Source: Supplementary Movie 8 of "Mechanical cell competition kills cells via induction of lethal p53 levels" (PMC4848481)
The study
The authors co-culture wild-type MDCK (dog kidney epithelial) cells with MDCK cells in which tetracycline-induced shRNA silences the polarity gene scribble (scribKD), and film how the two populations behave together.

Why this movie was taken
To test the role of E-cadherin-mediated adhesion in these co-cultures. Wild-type cells are unlabelled and seen only in transmitted light (grey); scribKD cells carry a nuclear GFP marker (green). Left panel: control. Right panel: junctions disrupted by EDTA and calcium-free medium, then culture in calcium-free medium (with 10% serum) plus an E-cadherin-blocking antibody; both populations are exposed. The panels are different fields. Live imaging, 10x air objective, started 2-4 h after the final medium change. The printed clock runs from 0 to 84 h over 43 frames, so about 2 h per frame if evenly spaced. Scale bars probably 100 µm (the value given for movie stills in the figures).

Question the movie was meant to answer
Does interfering with E-cadherin contacts change the movement, packing or number of the scribKD cells in co-culture with wild-type cells, compared with control?

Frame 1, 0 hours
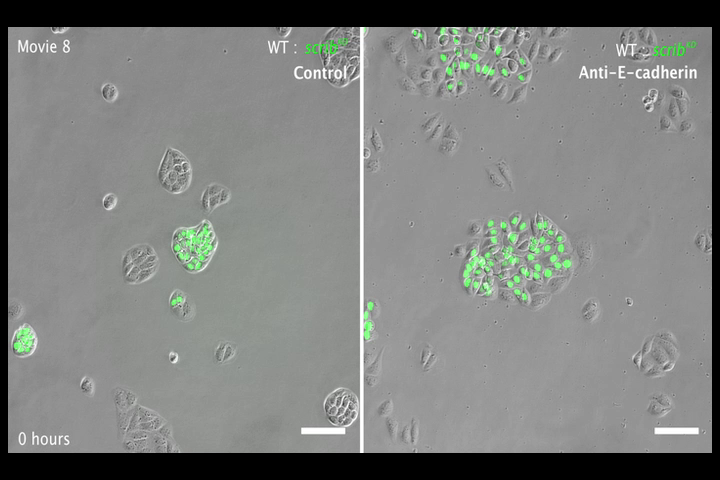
Two MDCK epithelial populations share a dish, and both are still subconfluent islands with open substrate between them. MDCK cells normally bind their neighbours through E-cadherin, whose calcium-dependent contacts couple to actin through catenins, so an island holds together, carries tension and moves as a unit. Scribble is a polarity scaffold that also supports junctions. In earlier MDCK work, scribble-silenced cells survived among their own kind but were compacted and eliminated when wild-type cells surrounded them. The experiment asks whether that interaction needs E-cadherin adhesion.

In the control, adhesion appears strong: the cells form compact islands with smooth, phase-bright rims, and the GFP-marked scribKD nuclei are crowded together. Most islands are of one type and have not yet met, although one small island already seems to pair two scribKD nuclei with unlabelled cells.

Under E-cadherin block, the scribKD cells lie in a broader, flatter patch with wider nuclear spacing and visible individual outlines, and unlabelled, presumably wild-type, cells already border it. Many wild-type cells nearby are spindle-shaped, in loose pairs or small groups. This fits junctions weakened before filming began, yet the cells still cluster, so adhesion is probably reduced rather than abolished. The blocked field also starts with more scribKD cells and more mixed contact, so each panel is best judged against its own start.

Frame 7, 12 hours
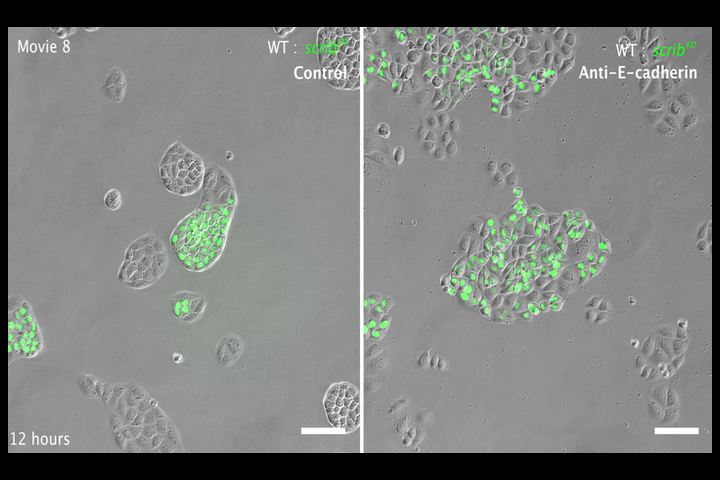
Both populations proliferate over these 12 hours, but they meet their neighbours differently. In the control, the central scribKD island makes contact with a small unlabelled, presumably wild-type, island at about 6-8 hours. The two then join under one smooth rim, with scribKD nuclei extending along one flank of the neighbour. This is what strong cadherin adhesion should allow: contacts form quickly and the merged island keeps its tension. The scribKD nuclei remain packed, but no loss is evident; their number rises.

Under E-cadherin block, the patch spreads with a ragged edge and its cells rearrange. A gap-like area opens between scribKD groups at about 4-6 hours and closes by 8. A spindle-shaped scribKD cell reaches past the large unlabelled border cell at 10 hours, and by 12 scribKD cells flank that cell's outer side. Weaker contacts probably permit this neighbour exchange. A nearby unlabelled pair becomes four clustered cells, so division continues and some cohesion persists.

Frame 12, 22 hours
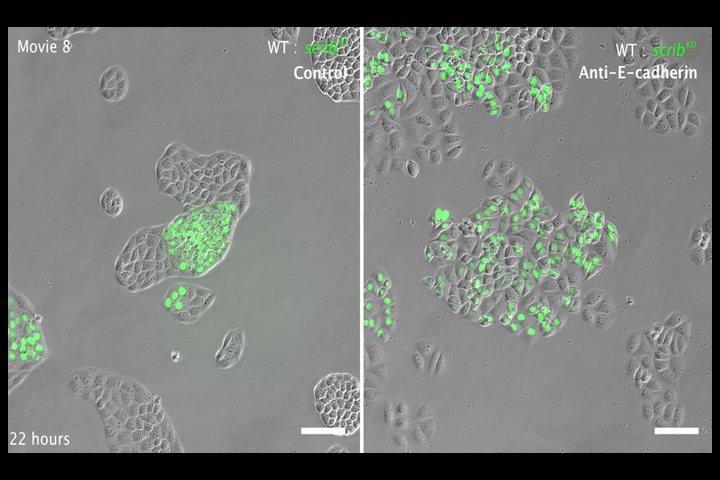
Wild-type neighbours now border the control scribKD island on two sides. The upper wild-type island fuses with the small one already attached by about 14-16 hours, then a second wild-type island docks on the opposite flank at about 18 hours and shares a smooth outline by 22. The wild-type cells spread and flatten, and the scribKD extension along the upper neighbour shortens into a sharper boundary. ScribKD cells keep dividing, but their patch grows with them: its footprint increases by about a third, roughly in step with nuclear number, and neighbouring nuclei stay about 14 µm apart. Contact on two sides has therefore reshaped the patch without yet compacting it overall. One outer flank remains free, so this is not full surrounding, and no net loss is evident.

Under E-cadherin block, the scribKD patch keeps expanding and stays loosely packed, with unlabelled cells scattered among its nuclei. A group of especially bright, large scribKD nuclei travels along its margin and juts outward by 22 hours. The patch reaches the four-cell wild-type cluster without visibly compacting, consistent with weak coupling, though that contact is small and recent.

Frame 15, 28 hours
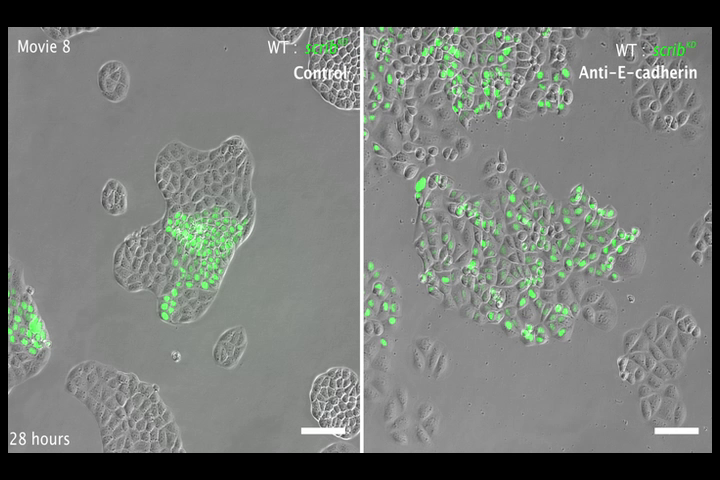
The control scribKD patch gains a third wild-type-containing neighbour. ScribKD cells bridge to the small mixed island below it by 24 hours, and by 28 hours both lie within one smooth outline, as strong cadherin adhesion would allow. The patch then deforms unevenly: its nuclei pile up against the upper wild-type island, which has spread, but thin out toward the new contact. This suggests directional compression, perhaps from wild-type pushing, with scribKD cells moving into the opening. The outer flank is still largely free, and no clear loss is seen. ScribKD nuclei at the field edge also draw into a denser cluster.

Under E-cadherin block, the patch broadens and its margin keeps rearranging. The very bright scribKD cells travel outward toward wild-type cells, leaving a thin strand along the edge. Small refractile clumps and rounded cells, both labelled and unlabelled, become common by 28 hours. Some rounded pairs are probably dividing, but detachment or death is possible. Crowding here is local and scattered, without patch-wide compaction.

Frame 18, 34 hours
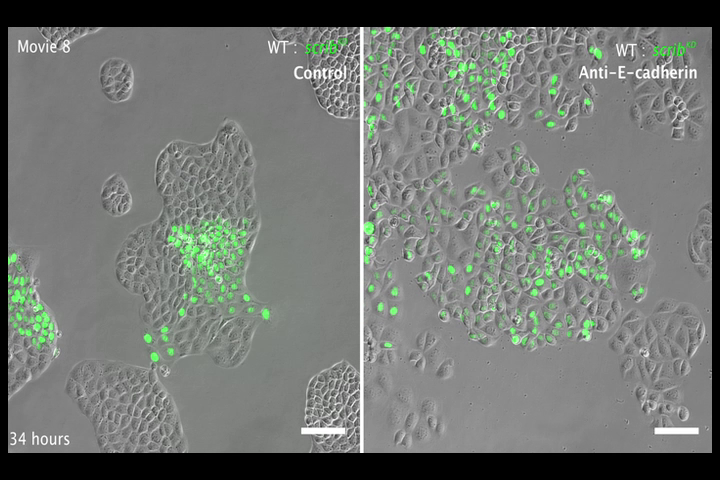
Control contacts keep forming quickly, and the scribKD population is splitting into a compacted core and a spreading front. The small unlabelled island below docks at about 32 hours and by 34 shares a continuous sheet with the composite, as expected of strong cadherin adhesion. ScribKD nuclei stay tightly packed against the upper wild-type cells, but others fan out toward the opposite end, one reaching the free flank. The larger, brighter nuclei of the former mixed island move outward and by 34 hours approach a large wild-type island. Compression thus remains one-sided where open substrate offers an escape, with no clear net loss. The denser cluster noted earlier at the field edge has loosened again, so it was transient.

Under E-cadherin block, the very bright scribKD pair leaves the patch margin by 30 hours, then meets rounded cells beyond it. Other patch cells spread after it and bridge to the neighbouring population by 32-34 hours. This gap closure shows that contact and some cohesion persist, yet scribKD nuclei remain dispersed among unlabelled cells, without patch-wide compaction.

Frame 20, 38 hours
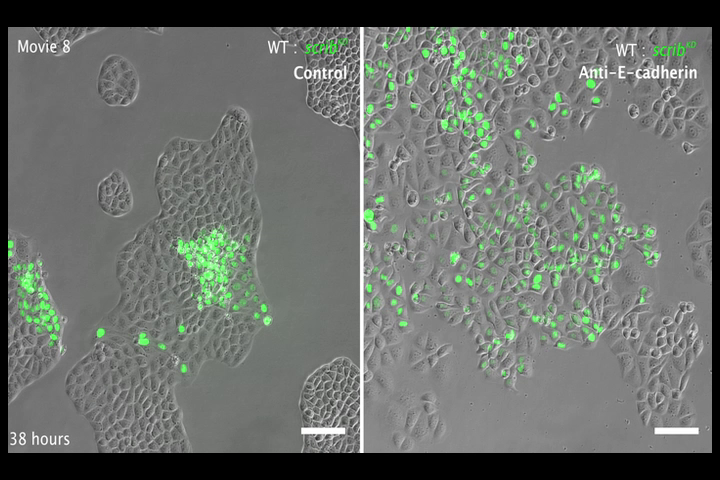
Wild-type cells now press the control scribKD core from several sides, and its spreading front largely reverses. Unlabelled cells spread along the flank and into the region those scribKD nuclei occupied, while the core narrows into a dense, refractile cluster, probably of taller or rounded cells. Until now the patch had grown as its cells divided; its footprint instead shrinks by roughly a tenth or more in these 4 hours, and its centre shifts away from the wild-type islands. Division cannot do that, so wild-type pushing, scribKD contraction or scribKD cells moving away must contribute. A few nuclei remain more widely spaced by the free flank, where one cell rounds up, either dividing or dying. The large wild-type island below joins by 36-38 hours, leaving the brightest scribKD cells strung along the seam. ScribKD cells at the field edge also crowd against their free rim again as unlabelled cells occupy more of the area behind them.

Under E-cadherin block, the patch bridges more broadly to the population above, sends a new lobe into open substrate and keeps its nuclei dispersed. Marginal scribKD cells briefly line the large wild-type border cell at 36 hours, then separate. Tight clusters remain local, so extensive mixed contact still has not produced patch-wide compaction.

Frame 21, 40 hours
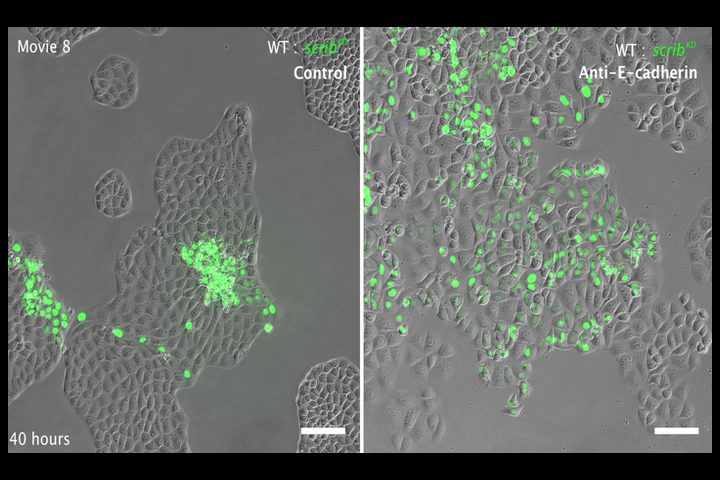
Control wild-type cells tighten their hold on the scribKD core while still spreading outward as sheets. The core contracts into a narrower, oblique band of overlapping nuclei and refractile cell bodies, with large, flat wild-type cells along its inner flank. This fits continued compression, although overlap makes losses hard to count and scribKD contraction could contribute. The rounded cell at the free flank has neither divided nor flattened, which leans slightly toward death but does not establish it.

The lower wild-type island advances to meet the scribKD-bearing colony at the field edge, closing most of the gap. The brightest scribKD cells move ahead along this seam: one pair separates, and the leading cell almost reaches that colony. Isolated scribKD cells thus remain motile while the large group is packed.

Under E-cadherin block, the lower lobe lengthens into a thin file of scribKD cells crawling onto open substrate, and others line up along the upper margin. Nuclei elsewhere stay dispersed, with no patch-wide compaction.

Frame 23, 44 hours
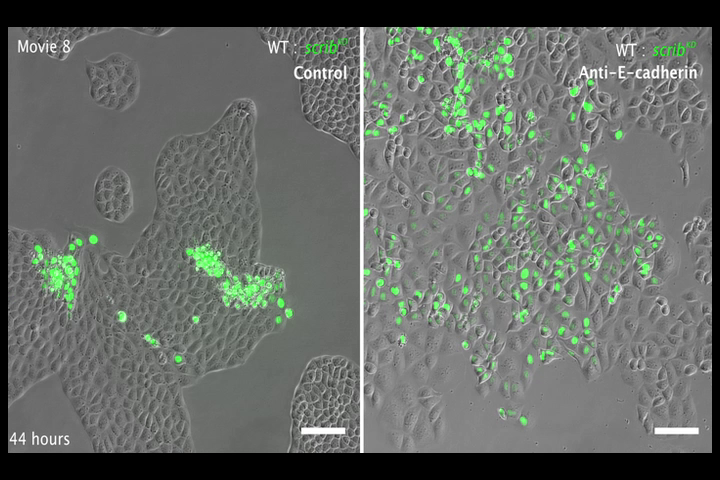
Wild-type cells now pinch the control scribKD core in two and wrap its free upper side. Its band narrows by 42 hours, and by 44 it forms two dense, refractile clusters joined at a thin waist: the inner one lies within the wild-type sheet, while the outer one bulges toward the remaining open substrate. Pushing from both sides would explain this.

At the field edge, contact sets the whole scribKD colony moving. Wild-type cells fuse along its exposed side by 42 hours while its nuclei are still spaced. The colony then travels toward its free rim at about 20 µm per hour, roughly three times its earlier pace, and its nuclei pack by 44 beside elongated wild-type cells. This resembles the contact mediated migration reported in this study's other wild-type and scribKD co-cultures. Several scribKD cells isolated in the seam become small or phase-bright, suggesting rounding or early death, though none clearly disappears. The free-flank cell is still round and phase-bright about 8 hours after it rounded. That is long for a mitosis, so damage or weak attachment is likelier, although its nucleus stays intact.

Under E-cadherin block, scribKD cells detach from the tip of the lower file and others bridge the upper gap. Nuclei stay dispersed despite broader mixed contact.

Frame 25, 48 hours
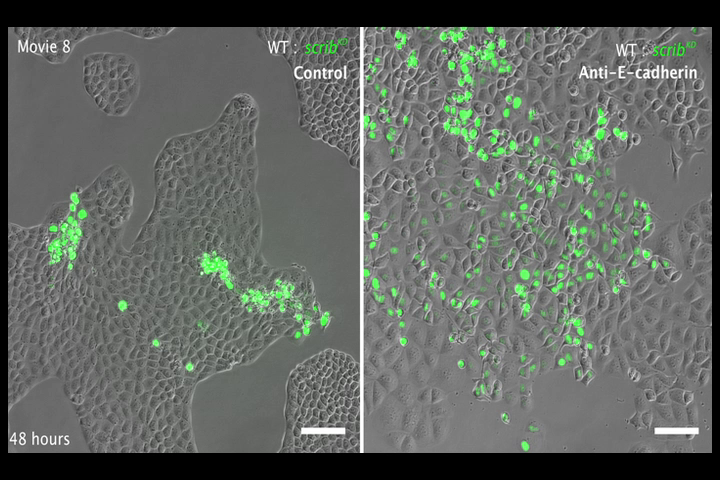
Scribble-silenced cells in the control now show their first convincing loss. One isolated scribKD cell within the wild-type sheet has a bright, compact nucleus at 44 hours, looks irregular at 46, and leaves only dim GFP fragments by 48, which fits death and nuclear breakdown. Nearby, a closely spaced scribKD pair is reduced to one bright nucleus beside debris, probably a second death. Wild-type cells pack around these remnants as a continuous polygonal sheet, leaving no gap.

The core's waist stretches almost to separation. Its inner cluster shrinks in footprint, while outer scribKD cells loosen and stream toward the free flank, as expected if neighbours squeeze them toward open substrate. The field-edge colony keeps travelling toward its free rim, about 80 µm further in these 4 hours. Its rear advances as well as its front, and wild-type cells fill in behind it, so the group is displaced as a whole rather than merely losing its rear cells. Its leading cells reach a small wild-type island by 46 hours, and that island joins the sheet by 48.

Under E-cadherin block, scribKD cells fill more of the upper gap, and one bright group tightens locally, but most nuclei stay dispersed while detached cells crawl farther out.

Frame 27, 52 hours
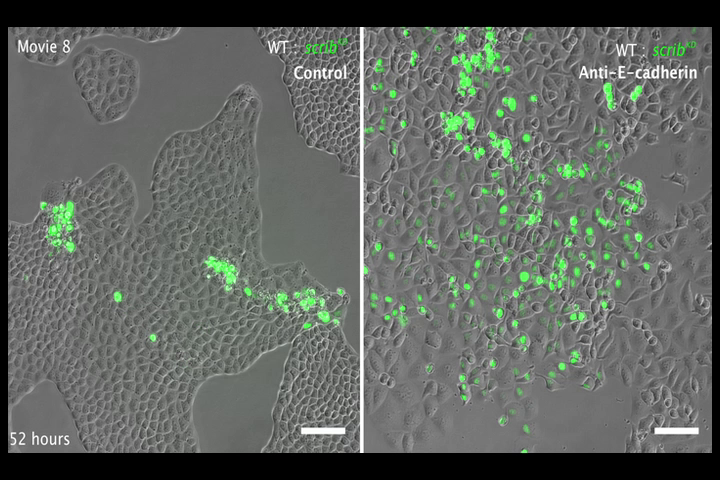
Wild-type cells in the control now close off the scribKD core's escape route, and losses continue. The waist gives way: the inner cluster is held inside the wild-type sheet, while a single nucleus and fine GFP-bearing debris are left in the gap. The outer cluster thins to fewer, separated nuclei among refractile fragments, which suggests death as well as dispersal. A dense wild-type island from below reaches this flank by 52 hours, and unlabelled cells spread along the opposite side. One isolated scribKD cell, still round and bright at 50 hours, is gone by 52 without clear debris, so it probably died or was shed. The field-edge colony contracts further and appears to lose nuclei.

Under E-cadherin block, a bright scribKD group tightens at 50 hours but splits into two by 52, so that compaction was reversible. Several other refractile clumps form, including one where marginal cells had lined the patch. Residual adhesion or local dying could explain them; most lower nuclei stay dispersed.

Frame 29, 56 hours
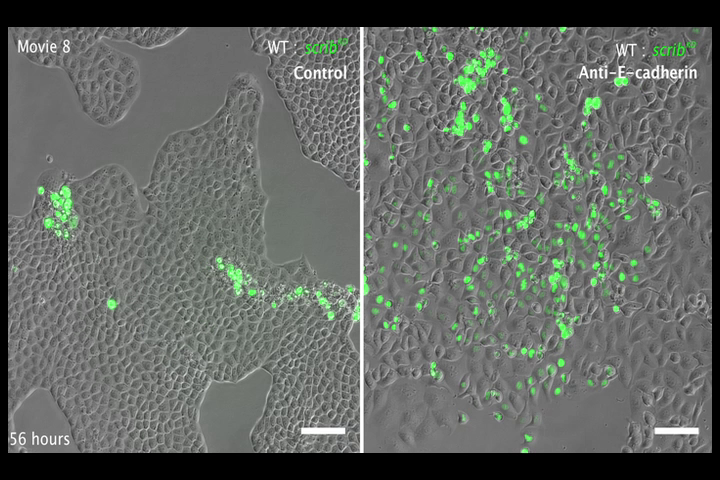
Wild-type sheets now close around the control scribKD remnant from both sides, and elimination continues. The inner cluster flattens into a narrow oblique strip running into a band of refractile fragments with few intact nuclei, while the lower wild-type island seals against its flank and other unlabelled cells line the opposite side. The outermost scribKD cells are displaced out of view, so not every missing nucleus is a death, but the accumulating debris supports real loss. One of the two remaining isolated scribKD cells disappears by 54 hours without leaving a gap; the other stays bright and round. The field-edge colony remains compact among debris against its free rim.

Under E-cadherin block, refractile marginal scribKD cells loosen by 54 hours, leaving a small remnant by 56, while unlabelled cells close much of the nearby open substrate. Very bright groups reshape and drift. A clump breaks into a string of small fragments, suggesting local death, yet most scribKD nuclei remain dispersed and numerous despite the denser mixed layer.

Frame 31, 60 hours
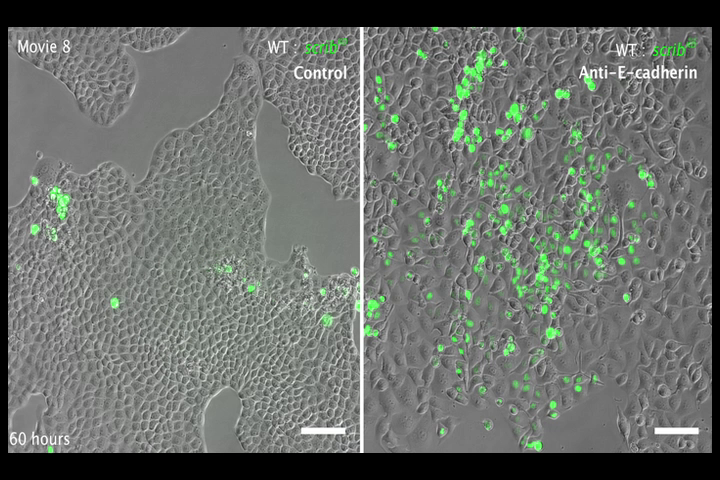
Elimination of the control scribKD core is nearly complete. Its inner strip falls from a packed row of nuclei at 56 hours to a small cluster at 58, then to one or two bright nuclei among dim GFP fragments by 60. These nuclei fragment and fade in place, so death, rather than displacement, best explains this loss. Wild-type cells meanwhile pack into a denser sheet around the debris, narrow the remaining open substrate and join the upper neighbouring island by 60. Continued division and spreading would let them replace the lost cells without opening a gap. The field-edge colony also shrinks to a small knot with a few separated cells. One isolated scribKD cell stays round and bright, so loss is not synchronous.

Under E-cadherin block, scribKD cells remain numerous and mostly dispersed in a thickening mixed layer. A refractile clump at 58 hours loosens by 60, while very bright cells regroup into a string. Scattered rounded cells and fragments suggest some death, but without comparable patch-wide collapse.

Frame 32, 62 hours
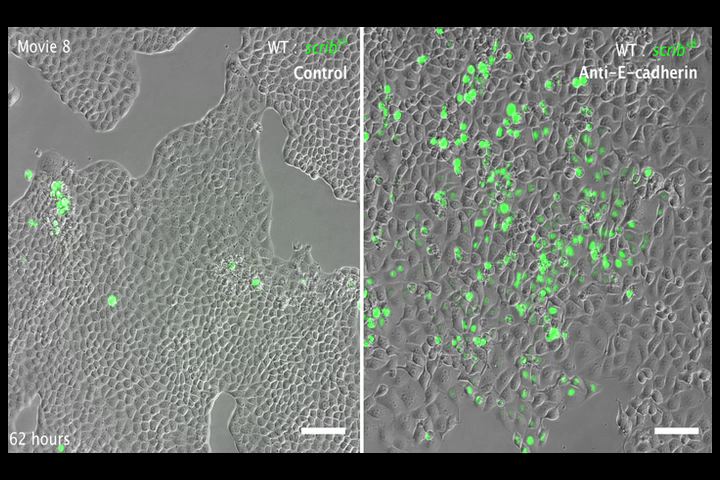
Remaining scribKD cells in the control are still being lost without visible breaks in the wild-type sheet. On the core's former outer side, a bright, rounded scribKD cell and smaller labelled neighbours disappear, leaving dim fragments and debris; death with shedding or clearance is likely, though a cell at the field edge may simply have moved out of view. The core retains two bright nuclei in debris. The field-edge knot persists, one neighbouring nucleus shrinks and dims, and the round isolated cell is unchanged. Wild-type cells meanwhile broaden their bridge to the upper island and narrow the lower cleft, so expansion continues around the remnants.

Under E-cadherin block, the string of very bright scribKD cells breaks into separate cells and small groups scattered among unlabelled neighbours. This argues against stable compaction and fits weak, exchangeable contacts. Elsewhere, scribKD nuclei curve around a few rounded cells, a new but local arrangement. Refractile cells and speckled GFP suggest some ongoing death, yet scribKD cells remain numerous and dispersed.

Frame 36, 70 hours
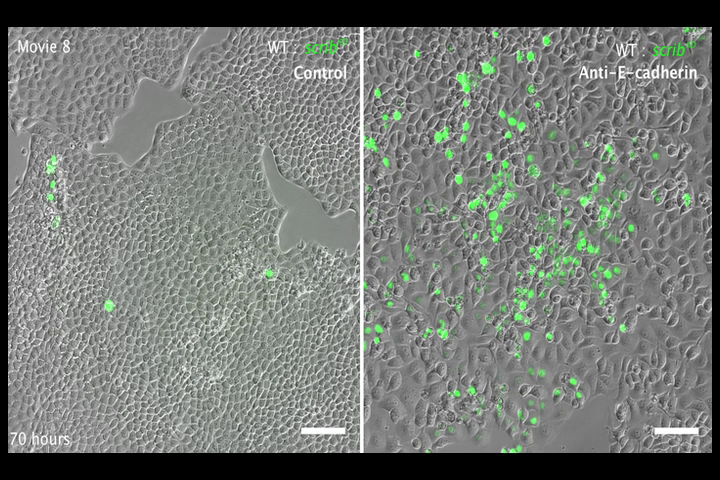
Wild-type cells in the control close most of the remaining space as the last scribKD groups dwindle. The lower cleft zips into a seam by 64 hours and its last slivers close by 66. The upper island meets the sheet beside the field-edge colony at about 68 hours and fuses with it by 70, leaving enclosed pockets of open substrate. That colony thins from a knot to a narrow file of a few bright nuclei. The scribKD cell at its free rim loses its GFP by 68, when only a dark rounded remnant lies where it was, which fits death; squeezing and death probably act together. The core's inner nucleus is lost by 66, while its outer neighbour and the round isolated cell persist. Wild-type cells become smaller and denser, as expected of continued division in a filling sheet.

Under E-cadherin block, scribKD groups keep forming and dispersing: a tight bright cluster at 66 hours has loosened by 70. Speckled GFP and refractile cells, including unlabelled ones, suggest death in both populations, perhaps partly from the treatment. Some scribKD loss is likely, but many intact nuclei remain dispersed, without patch-wide collapse.

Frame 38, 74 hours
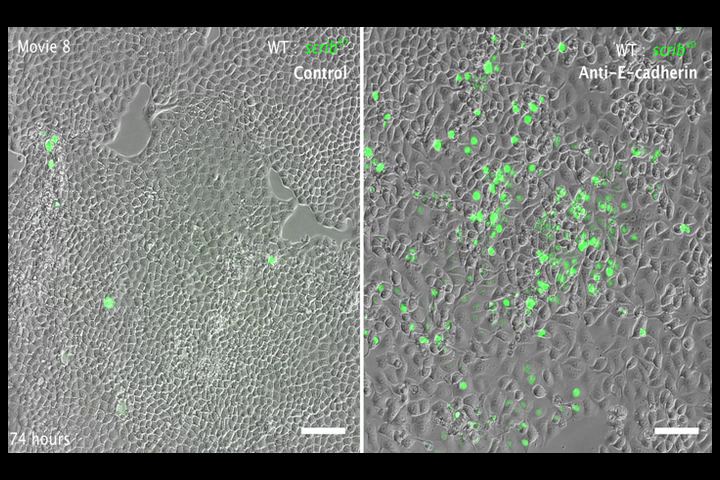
Wild-type cells in the control are closing the last gaps in their sheet and, where it is already continuous, have begun to pump fluid. The upper pocket shrinks steadily, with taut-looking lines radiating from one edge by 74 hours. The pocket beside the former core pinches into two, as expected of coordinated crawling or contraction by well-coupled cells around a hole. A small blister appears in the lower sheet at 72 hours and has enlarged by 74. It is probably a dome: MDCK cells pump fluid from apical to basal side, lifting patches of a confluent sheet off the substrate (PMC10690596). The field-edge scribKD file shortens from about five bright nuclei to three and a faint remnant, leaving granular debris among tightly packed wild-type cells, so death there continues. The round isolated cell and the core's outer nucleus persist, showing that wild-type surroundings alone do not remove every cell quickly.

Under E-cadherin block, scribKD cells draw together moderately: several nuclei gather into a refractile, grape-like clump by 74 hours, while large, flat unlabelled cells occupy the space below the patch. Fewer labelled cells remain near the top and bottom, through death or movement. Unlabelled cells also form rounded clumps, so clumping is not specific to scribKD cells, many of which remain intact and dispersed.

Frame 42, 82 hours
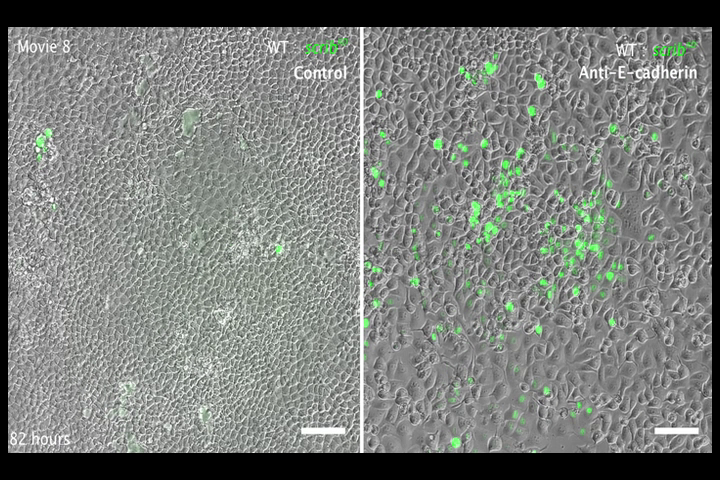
Wild-type cells in the control complete their monolayer, closing every visible pocket. The upper hole collapses within about 4 hours, the other narrows to a slit by 78 hours, and both are sealed by 80. This speed fits well-coupled cells drawing inward and crawling together, with continued division supplying smaller, denser cells. The probable dome in the lower sheet swells to about 1,000 µm² at 76 hours, doubles into two blisters at 78 and is flat by 80. Several new ones rise by 82, one of them near the closed upper pocket. Such cycling suggests that trapped fluid repeatedly leaks out and builds up again.

The long-lived round scribKD cell keeps its bright GFP until 74 hours, leaves a faint remnant at 76, then vanishes without opening a gap. Its loss was therefore delayed rather than avoided, probably through death and shedding. One outer core nucleus and a small field-edge knot persist among refractile debris.

Under E-cadherin block, the grape-like scribKD clump loosens by 78 hours, so that compaction too was reversible. ScribKD nuclei then gather into two looser groups, with unlabelled cells occupying much of the space between them. Some crowding and speckled GFP remain, but many intact nuclei survive in a nearly filled layer, so density alone has not reproduced the control's near-complete elimination.

